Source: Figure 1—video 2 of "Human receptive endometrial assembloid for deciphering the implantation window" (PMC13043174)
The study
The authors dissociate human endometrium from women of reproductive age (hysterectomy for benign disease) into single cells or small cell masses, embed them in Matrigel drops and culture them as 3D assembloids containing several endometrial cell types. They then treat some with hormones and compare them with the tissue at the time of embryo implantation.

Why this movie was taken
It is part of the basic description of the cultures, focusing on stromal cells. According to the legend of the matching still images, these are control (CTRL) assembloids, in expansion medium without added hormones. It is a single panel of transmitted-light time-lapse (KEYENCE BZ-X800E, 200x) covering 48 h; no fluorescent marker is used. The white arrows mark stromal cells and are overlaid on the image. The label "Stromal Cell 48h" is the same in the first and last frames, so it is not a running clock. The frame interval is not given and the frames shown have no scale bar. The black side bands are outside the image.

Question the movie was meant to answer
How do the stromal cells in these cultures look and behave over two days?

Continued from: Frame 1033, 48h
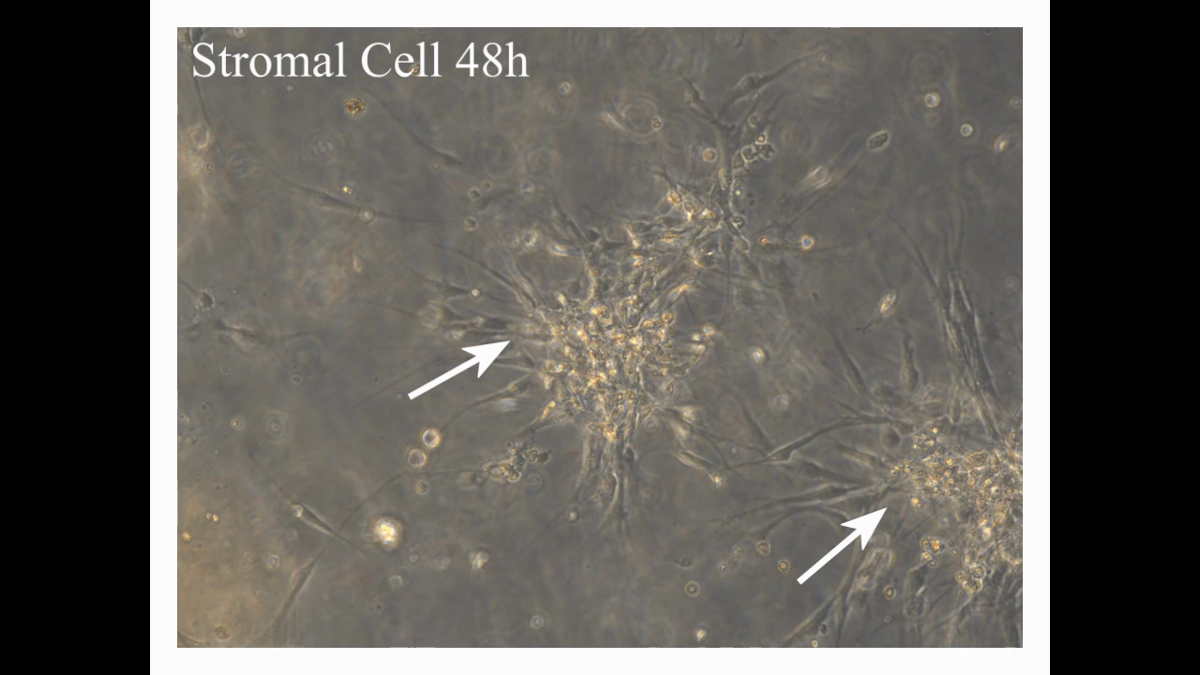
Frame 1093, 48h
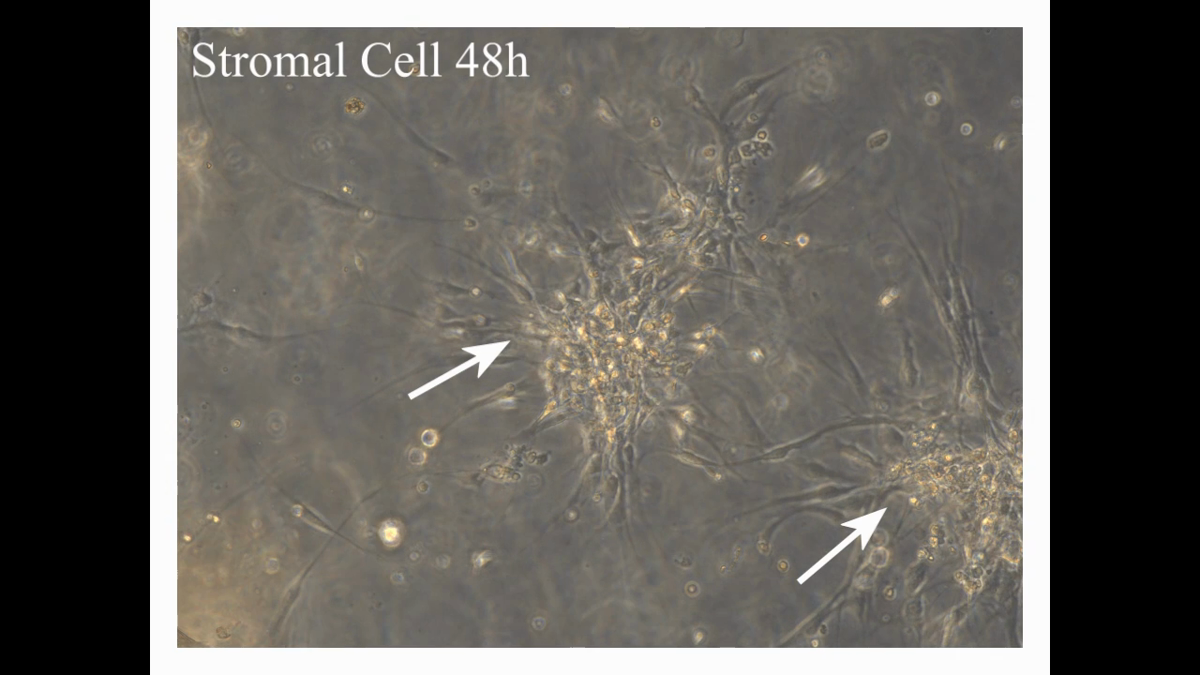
The leading stromal spindle may be releasing its rear, the step that lets a mesenchymal cell complete its move. The long, curved trailing process that ran back past the two round cells now ends as a straight taper partway there, leaving a gap before the faint strand from the clump beside the central cluster, while the body stays beyond its neighbour. Rear adhesions could have detached and actomyosin tension pulled the tail in, but the thinnest part could equally have left focus.

The neighbour's long process away from the crossing has also shortened or faded, and a new thin process appears to run out beside the left-edge body. The isolated cell near the left edge is sharply bipolar again, so its earlier shortening was probably defocus. The restless cell above the lower-arrow cluster has lost its tail, so its polarity was again brief.

The central and lower-arrow clusters' spindles now look almost continuous, and the cores hold. The changes come in two steps, each followed by a held image.

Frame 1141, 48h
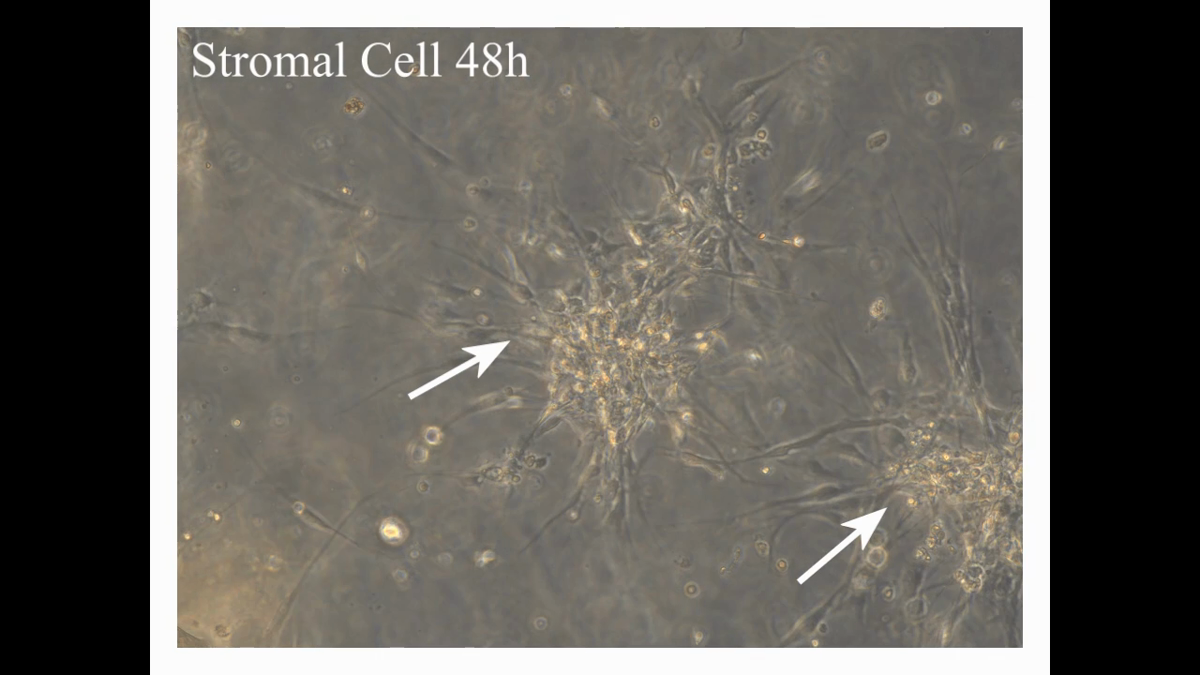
The stromal cells at the central cluster's edge are still sending out new processes. From its far-side bundle, a long, thin process now curves outward, and a strand appears to link the cluster to the small clump beside it. Both probably reflect actin-driven probing along matrix or neighbouring cells, though sharper focus may have revealed the strand. The looser group's legs stand out as a star around its core for the same two possible reasons.

The leading spindle's trailing process can first be traced again, faintly, beyond the taper toward the round cells, then fades in the softer last image. Its rear has therefore not clearly released; a thin tail drifting in and out of focus explains this as well.

The restless cell above the lower-arrow cluster regains a short tail and then becomes a round, granular body with a ragged fringe, one more turn of the shape changes it has shown throughout.

A faint rounded outline that has hung around the crossing fades. It could be the enlarged left-edge body or another gland at a different depth, so it says little about growth now. The spindles between the central and lower-arrow clusters remain nearly continuous, and the cores do not gather. The changes come in two steps, each followed by a held image.

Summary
The stromal cells turn from packed, mostly rounded masses into an outward-radiating network of spindle cells, while the gel around them is drawn inward. The film carries no running clock, so the times assume even sampling of 48 h. It holds about 40 distinct images, roughly one per 1.2 h, each mostly held for about 30 frames; pauses within a hold are uninformative, and two larger jumps suggest the spacing is not quite even. At the start, clusters already send out fine processes, probably actin-driven and integrin-anchored.

By about 12 h, longer processes radiate from the central and lower-arrow clusters, and cells bridge the central and looser groups. By about 24 h, bodies follow: one spindle has left the central cluster while trailing a long process. From about 20 to 29 h, round, unspread cells on opposite sides of the central cluster converge fastest; over the film they come 17–20% closer. By about 36 h, the leading spindle has crossed a neighbour without recoil, more single cells are spindle-shaped, and the central and lower-arrow clusters nearly touch through extended cells. Later its body passes the crossing; whether its rear releases stays unclear. By 48 h, long processes appear to link the clusters and the looser group is mostly elongated cells. The cores reshape without gathering.

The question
Unstimulated stromal cells look fibroblast-like: tapered, often bipolar, with long processes radiating from clusters. They spread, probe, retract, migrate, bridge gaps and probably pull on the gel. The clusters themselves do not merge. The movie answers this clearly for shape and general behaviour. The first frame shows largely rounded clusters, the first-quarter frame shows outgrowth and bridging, the midpoint frame a migrating spindle, and the three-quarter and last frames the network.

It answers only partly for mechanism and rate. Focus shifts, missing scale and frame interval, and overlapping depths obscure speed, junctions, division and death. Identity rests on shape and the arrows; some isolated cells that keep changing shape may be leukocytes. With no hormone-treated culture in this movie, decidualisation and receptivity are not tested.

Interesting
1. Single cells polarise late and reversibly. A clumped, rounded cell near the left edge is bipolar by about 36 h, and others round up again. They may need time to build adhesions or receive cluster signals. Confidence is moderate; defocus could mimic some losses. Track labelled single stromal cells in z-stacks, with integrin blockade or cluster-conditioned medium.

2. Two spindles cross, and the leader's body passes without recoil. This could mean weak contact inhibition, or different depths. Confidence in the passage is moderate, in contact low. Confocal imaging with membrane and N-cadherin labels would separate these.

3. Round cells move toward the central cluster from the left-edge side, from below and from the side facing the lower-arrow cluster, while objects far above barely move. Opposite directions rule out drift, and a push from the enlarging left-edge body cannot move cells on the far side, so stromal pull is the likelier main cause. Endometrial stromal cells contract collagen gels in other work [PMC7460043]. Confidence in the convergence is high, in its cause moderate, because some of these cells may crawl. The smooth, probably epithelial left-edge body does enlarge during the first half, so local pushing may add to it. Embedded beads, EPCAM labelling, and myosin or CFTR inhibitors would distinguish pull from push.

